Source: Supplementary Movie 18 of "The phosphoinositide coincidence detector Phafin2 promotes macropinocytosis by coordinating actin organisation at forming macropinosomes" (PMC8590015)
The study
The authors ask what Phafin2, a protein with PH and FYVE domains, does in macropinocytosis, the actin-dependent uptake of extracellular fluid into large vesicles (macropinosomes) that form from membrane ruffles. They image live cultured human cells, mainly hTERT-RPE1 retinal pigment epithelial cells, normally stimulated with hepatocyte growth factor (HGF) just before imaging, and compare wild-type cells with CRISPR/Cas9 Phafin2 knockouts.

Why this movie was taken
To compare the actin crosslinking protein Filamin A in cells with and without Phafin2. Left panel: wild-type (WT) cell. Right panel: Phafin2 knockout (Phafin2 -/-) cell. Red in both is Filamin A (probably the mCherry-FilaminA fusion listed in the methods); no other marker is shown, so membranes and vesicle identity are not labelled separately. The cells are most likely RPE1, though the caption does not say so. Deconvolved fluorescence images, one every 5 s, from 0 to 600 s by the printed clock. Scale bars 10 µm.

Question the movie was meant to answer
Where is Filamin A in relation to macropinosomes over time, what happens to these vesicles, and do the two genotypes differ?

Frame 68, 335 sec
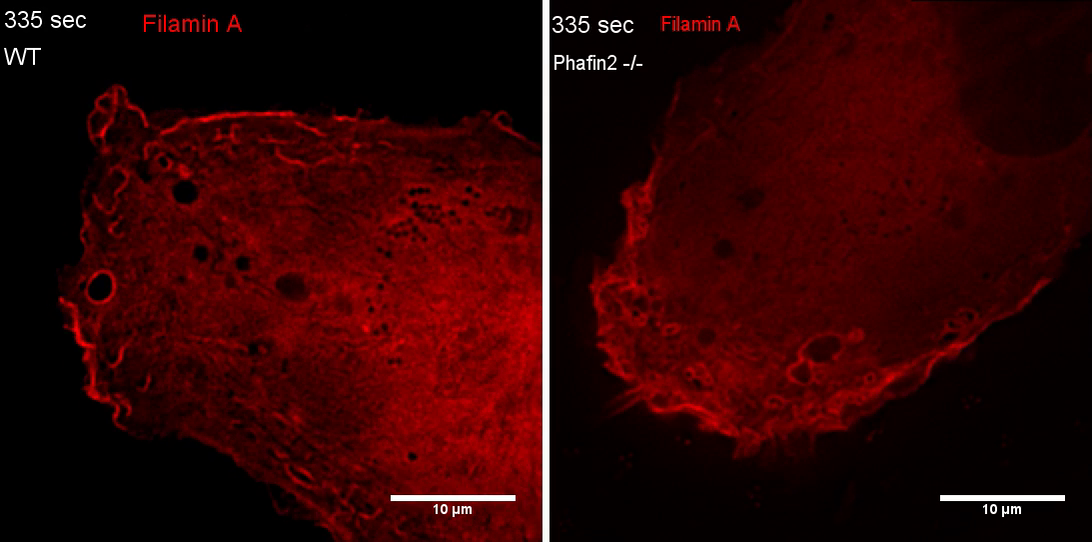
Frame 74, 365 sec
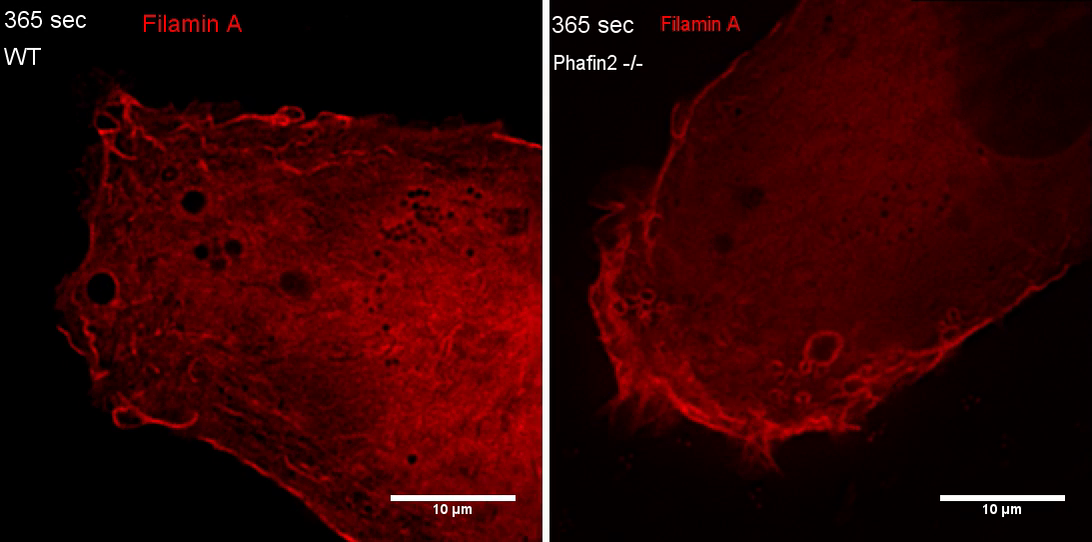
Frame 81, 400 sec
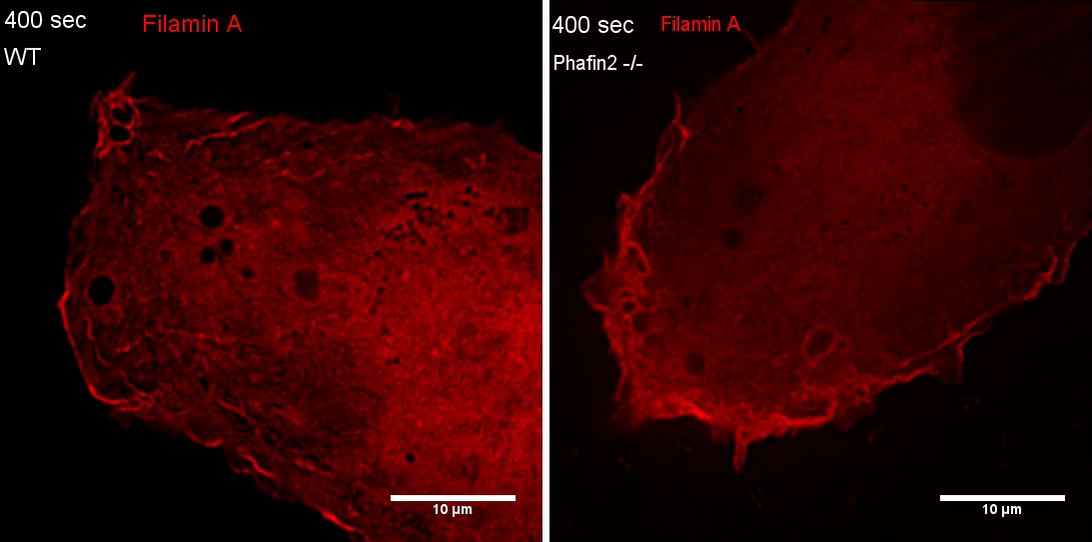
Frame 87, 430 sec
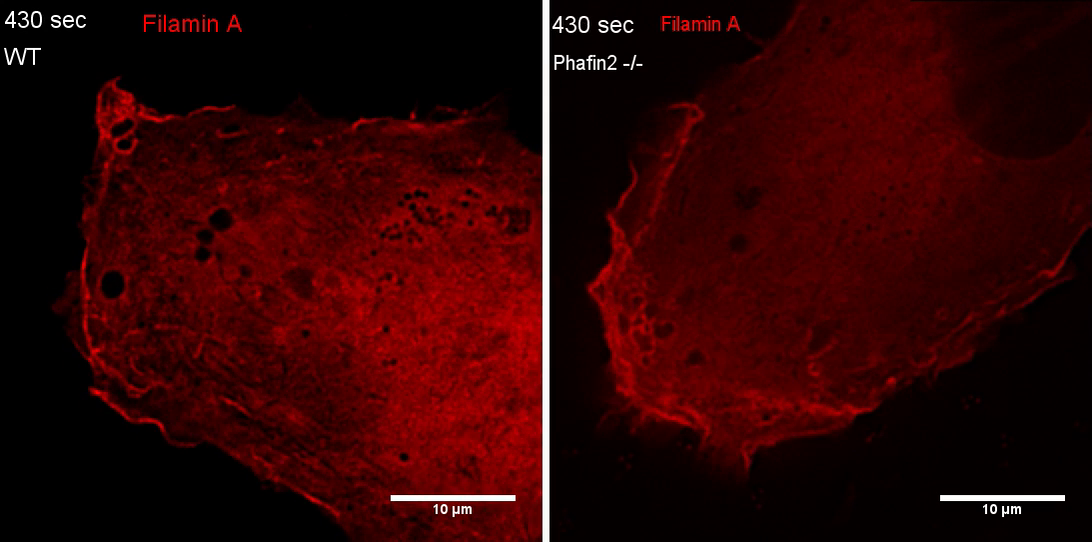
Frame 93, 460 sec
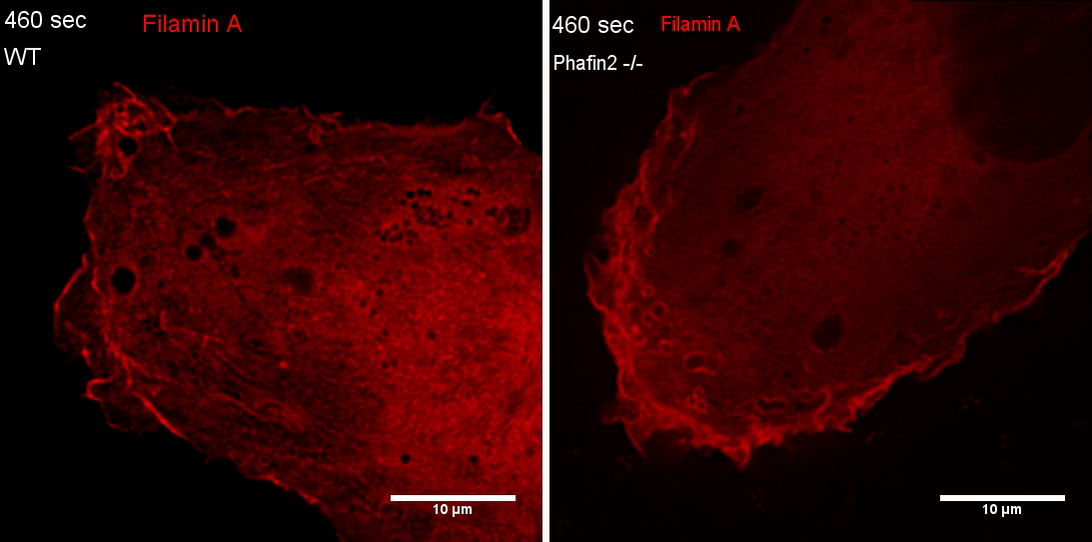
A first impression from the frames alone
Three large, nearly bare knockout vesicles disappear within about one 5 s interval. Seen: voids of 1.5 µm or more are clear in one frame and gone, or only a faint trace, in the next, without a resolved coat beforehand. Coated vesicles instead shrink over tens of seconds. Inference: there may be two routes of loss, slow shrinkage in a coat and abrupt failure of a bare vesicle by fusion with the plasma membrane or sudden tubulation. A model in which retained actin alone destroys the vesicle does not explain the second route.

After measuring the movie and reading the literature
Knockout vesicles shed their coat, then vanish
In one cell lacking Phafin2, two of two clearly followed large vesicles (and probably a third, smaller one) lost a coat of the actin-linking protein Filamin A, stayed bare for roughly 15 to 45 seconds, and then disappeared between two images taken 5 seconds apart.

What cannot be tested here: only Filamin A is labelled, in one plane, so fusion, tubulation and an exit from the plane are not directly visible. Counts are three events in one knockout cell.

A macropinosome is a droplet of outside fluid wrapped in membrane. In this movie it is a dark hole, with a bright rim if coated. The reader reported three bare holes that vanish within one 5 s interval. Two are clear. Vesicle B, about 2.4 µm across and steady for six frames, is present at 475 s and gone at 480 s, leaving a faint small ring for two frames. C goes the same way at 530-535 s. A, at 335-340 s, is weaker: it is about 1.3 µm across, and a smaller dark spot reappears nearby 5-15 s later. A neighbouring hole is steady at all three times. An automatic search for holes of at least 2 µm² lost in one interval found exactly B and C in the knockout and none in wild type. I did not count how many wild-type holes were that large, so this is no genotype comparison; smaller abrupt endings occur in both panels.

The reader's 'no coat beforehand' is wrong. B was coated until about 420 s, shed unevenly and was fully bare for about 20 s. C lost its coat at about 505-515 s, judged by eye. A was probably a bright ring until about 280 s and then bare for about 45 s, though it is faint while shedding. So two of two clear vesicles, and probably the third, shed Filamin A and were lost anyway.

Two routes of loss are not established. In the paper's membrane-labelled knockout movies the one vesicle shown in each also goes abruptly: crumpling between 70 and 75 s, or becoming a tubule between 20 and 30 s. The bare losses are most likely that ordinary collapse. No tubule is seen at A, B or C. One coated ring contracts over about 30 s as its Filamin signal rises, but one ring is not a kinetic comparison.

The source text says knockout vesicles keep Filamin A until they collapse, and the caption says they cannot shed it (a check and the supplied caption). Its Fig. S5c nevertheless plots about 9 of 30 that shed it, about 5 of which collapsed, against none of about 14 in wild type (bars read by eye). The event class is therefore already plotted. What remains is the timing: a bare pause, then loss within 5 s. Faster volumetric imaging with membrane and luminal pH markers, scored by Filamin signal, would test whether Phafin2 also acts after uncoating.

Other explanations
1. Exit from the focal plane (about 20% for any one event; most plausible for A). For: single plane; A is small and a dark spot reappears nearby. Against: B kept its size and depth for six frames; the neighbouring hole was steady at all three times. Not excluded without z.
2. Fast Filamin/actin crushing between frames (about 8%). For: a ring did contract with rising Filamin signal. Against: no Filamin flash left at the three sites.
3. Fusion with another vesicle (about 5%). For: seen once in Movie 17 at about 140 s. Against: no neighbour visibly enlarges at frames 97 or 108 (judged by eye).
4. Frame skip or display artefact (below 2%): surrounding structures move continuously.

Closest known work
PMC8590015 (source, passages opened) is the nearest: same collapse and the same shed-then-collapse class (about 5 of 30). Left as new: only the timing, a bare pause of about 15-45 s followed by loss of the hole within 5 s, in 3 events of one cell.
PMC8355319 (passages opened): PI3K inhibition in macrophages; ruffles that look closed shrink quickly and collapse into the cell surface. Same outcome, different cause, no Filamin.
PMC4179697 (review, passages opened): many ruffles recede; nothing on bare-vesicle collapse in the passages returned.
PMC8325962 (abstract only): Phafin2 recruits JIP4 to macropinosome recycling tubules; later stage.
PMC4852769 (abstract only): actin-coat compression of fused secretory vesicles; analogy only.

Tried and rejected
Rejected: that these vesicles never had a coat (clear for B and C, probable for A); that abrupt loss by itself marks a second route (Movies 11 and 12 show it as the usual collapse); a frame or intensity jump.
Set aside: a broad void tracker gave 180 WT tracks full of dropouts; checks returned nothing. The stricter detector found B and C unaided but missed A, so shallow holes are undercounted. The coated comparison ring starts almost bare (rim 1.02 at frame 38) and gains signal while contracting, so coat level does not simply fall with age; its tracker was lost from frame 45, and the later fading is by eye.
Not run: time to loss for all coated vesicles; count of WT holes of at least 2 µm².

